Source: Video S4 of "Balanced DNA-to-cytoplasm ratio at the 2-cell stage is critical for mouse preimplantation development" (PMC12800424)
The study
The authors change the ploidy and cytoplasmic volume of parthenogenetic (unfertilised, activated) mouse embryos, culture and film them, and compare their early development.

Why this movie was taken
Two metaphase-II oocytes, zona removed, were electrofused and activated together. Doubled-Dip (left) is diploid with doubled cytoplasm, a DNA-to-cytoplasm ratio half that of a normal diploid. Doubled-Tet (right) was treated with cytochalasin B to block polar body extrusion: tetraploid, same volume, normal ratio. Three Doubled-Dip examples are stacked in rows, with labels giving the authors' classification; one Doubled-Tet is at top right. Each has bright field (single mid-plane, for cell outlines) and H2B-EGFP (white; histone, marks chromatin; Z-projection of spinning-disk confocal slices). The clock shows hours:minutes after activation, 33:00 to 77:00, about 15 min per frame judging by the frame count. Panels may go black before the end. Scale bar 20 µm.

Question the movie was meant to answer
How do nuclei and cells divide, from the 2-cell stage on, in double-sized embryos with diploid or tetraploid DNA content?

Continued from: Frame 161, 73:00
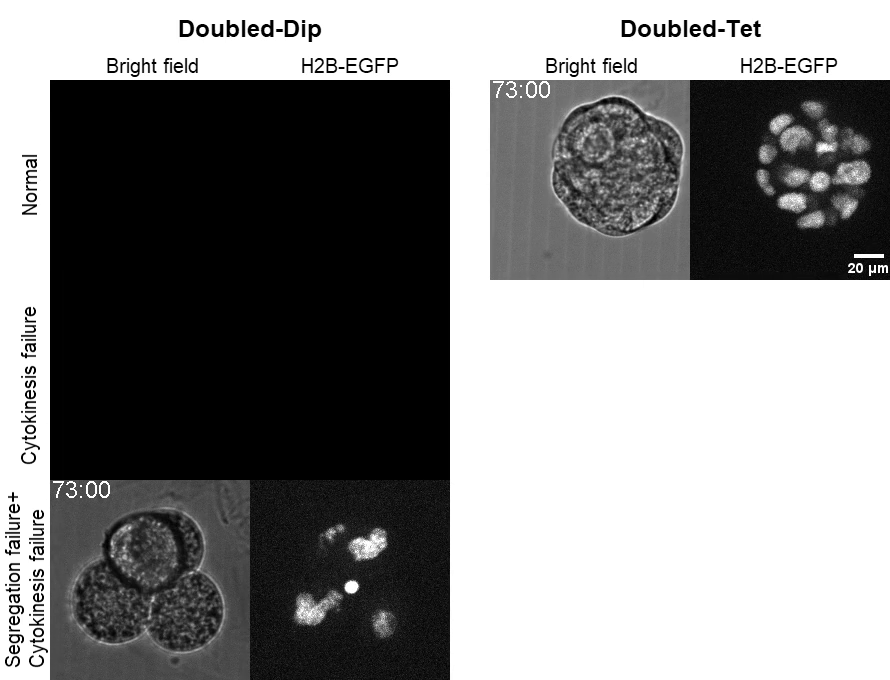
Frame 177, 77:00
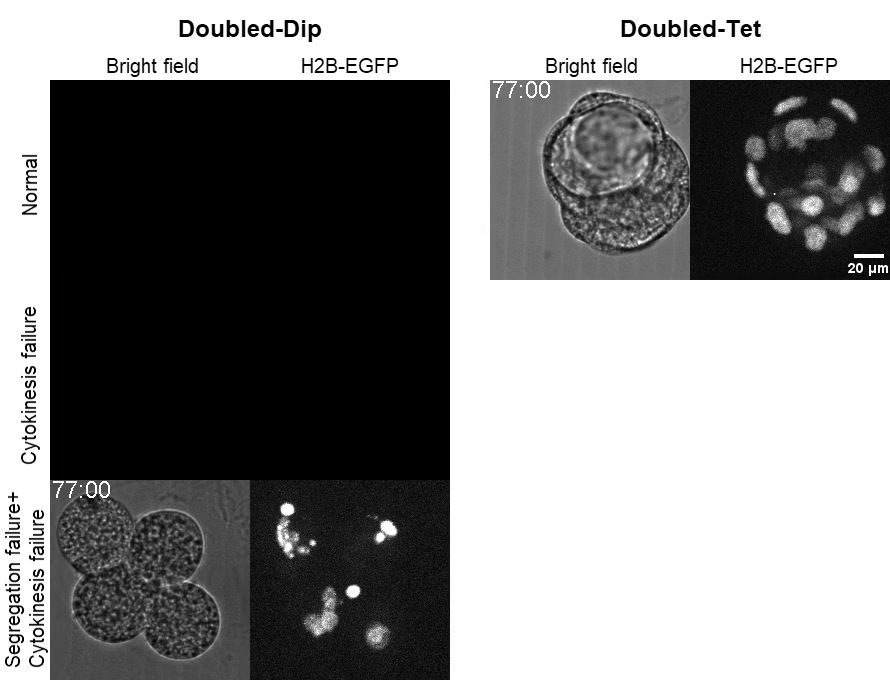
The tetraploid embryo forms a blastocoel, so its outer cells have probably become a sealed, pumping epithelium. A fluid-filled space enlarges continuously from about 25 to 65 µm and widens the embryo, while nuclei along its margin flatten and the others gather opposite the cavity. In mouse, trophectoderm Na⁺/K⁺-ATPase sets up the ion gradient that draws water in, and tight junctions retain it (PMC3162003). One more cell divides meanwhile: its chromosomes condense at 73:15, align at 73:30 and separate into two sets at 73:45, which fade into interphase nuclei by 75:00.

The bottom Doubled-Dip embryo is still four undivided cells. Its overlying blastomere slides aside and shows many small chromatin clumps, brighter partly because the cell moves into range. The upper right nucleus collapses to less than half its projected area between 74:30 and 75:00. That timing, about 11 h after its failed mitosis, fits a second mitotic entry, but its chromatin then breaks into two or three rounded, unequal balls without a plate, separated sets or furrow. Another abortive mitosis and pyknosis, the chromatin collapse of a dying cell, are both possible; both cells keep smooth, round outlines. The lower nuclei stay uncondensed, one lobed.

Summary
Cleaving embryos partition a fixed cytoplasm: each blastomere must condense and segregate its chromosomes, then furrow. Doubled-Tet did this repeatedly, in waves of chromosome separation at about 34:15–35:30, 47:00–48:00, 58:15–61:15 and 68:45–73:45. Its cells compacted by 66:00, and a blastocoel enlarged from about 25 µm at 73:00 to 65 µm by 77:00, implying a functioning outer epithelium.

Doubled-Dip varied. The top embryo divided later but regularly (39:00–41:15, 51:30–54:00, 62:15–67:30), and its record ended before compaction was established. In the middle embryo, one blastomere segregated chromatin at 36:15 without cleaving and had shown no further mitosis when last seen near 73:00. Its sister cleaved by 43:00, but one daughter failed cytokinesis around 67:00, probably after separating its chromatin. The bottom embryo reached four cells by 40:30; two blastomeres then entered mitosis, from 57:45 and 61:30, and each ended undivided with one irregular chromatin mass. Two of its cells held balled or fragmented chromatin by 77:00, from another abortive mitosis or cell death. The failed mitoses lasted longer than successful ones, so slippage after a delay is likelier than rushed exit. Small spindles, weak cortical signalling or a leaky checkpoint could explain the failures, but none was imaged.

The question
Partly answered. The double-sized tetraploid embryo segregates and cleaves regularly to blastocoel formation (34:45, 47:00, 58:30, 68:45, 77:00). Double-sized diploid embryos can divide normally (39:00–41:15, 54:00, 67:15–67:30), but can also separate chromatin without furrowing (36:15) or leave mitosis with no separation evident (57:45–59:15 and 61:30–64:00), once with a probable abortive furrow. Low ploidy in large cytoplasm therefore permits division without guaranteeing it. The Doubled-Dip examples were selected by outcome and there is one Doubled-Tet, so failure rates cannot be judged. Cytochalasin treatment and polar-body retention also differ between groups, and tetraploidy itself raises segregation errors in mouse embryos (PMC6811537), which these projections may not resolve. Early-ending records, single-plane bright field and out-of-range nuclei limit counts and late fates.

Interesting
1. The bottom embryo failed at the four-cell stage, when its nominal DNA-to-cytoplasm ratio matched that of two-cell Doubled-Tet, which divided. Current ratio alone may not explain failure; earlier aneuploidy, impaired genome activation or absolute DNA content might. The arithmetic is sound if chromosomes were shared equally; the cause is a guess. Remove cytoplasm at the one-, two- or four-cell stage, and karyotype the blastomeres.

2. The top Doubled-Dip embryo reached its second cleavage about 5 h late, then took about 11–14 h per cycle, close to Doubled-Tet's 10.5–13 h. Its delay may arise in one early cycle, perhaps during genome activation. In a companion film, normal-sized haploid embryos, whose ratio is also halved, reached this mitosis at about 36:30–41:00, against about 32:30 for a diploid. Moderate confidence for this embryo, low generally. Film from activation with FUCCI and a replication marker, and measure nascent transcription.

3. Chromosomes stayed condensed for about 1.5–2.5 h in the four failed Doubled-Dip mitoses, against 0.5–1.5 h in those that divided. The failing cells may have waited on a poor spindle and then slipped. In mouse two-cell embryos low spindle-poison doses do not prevent anaphase (PMC10965688), and checkpoint strength does not depend on cell size (PMC10889803), so spindle assembly is a better suspect than a diluted checkpoint. Moderate confidence in the durations, sampled every 15 min in few cells; low in the cause. Image microtubules with Mad1 and cyclin B, with and without Mps1 inhibition.

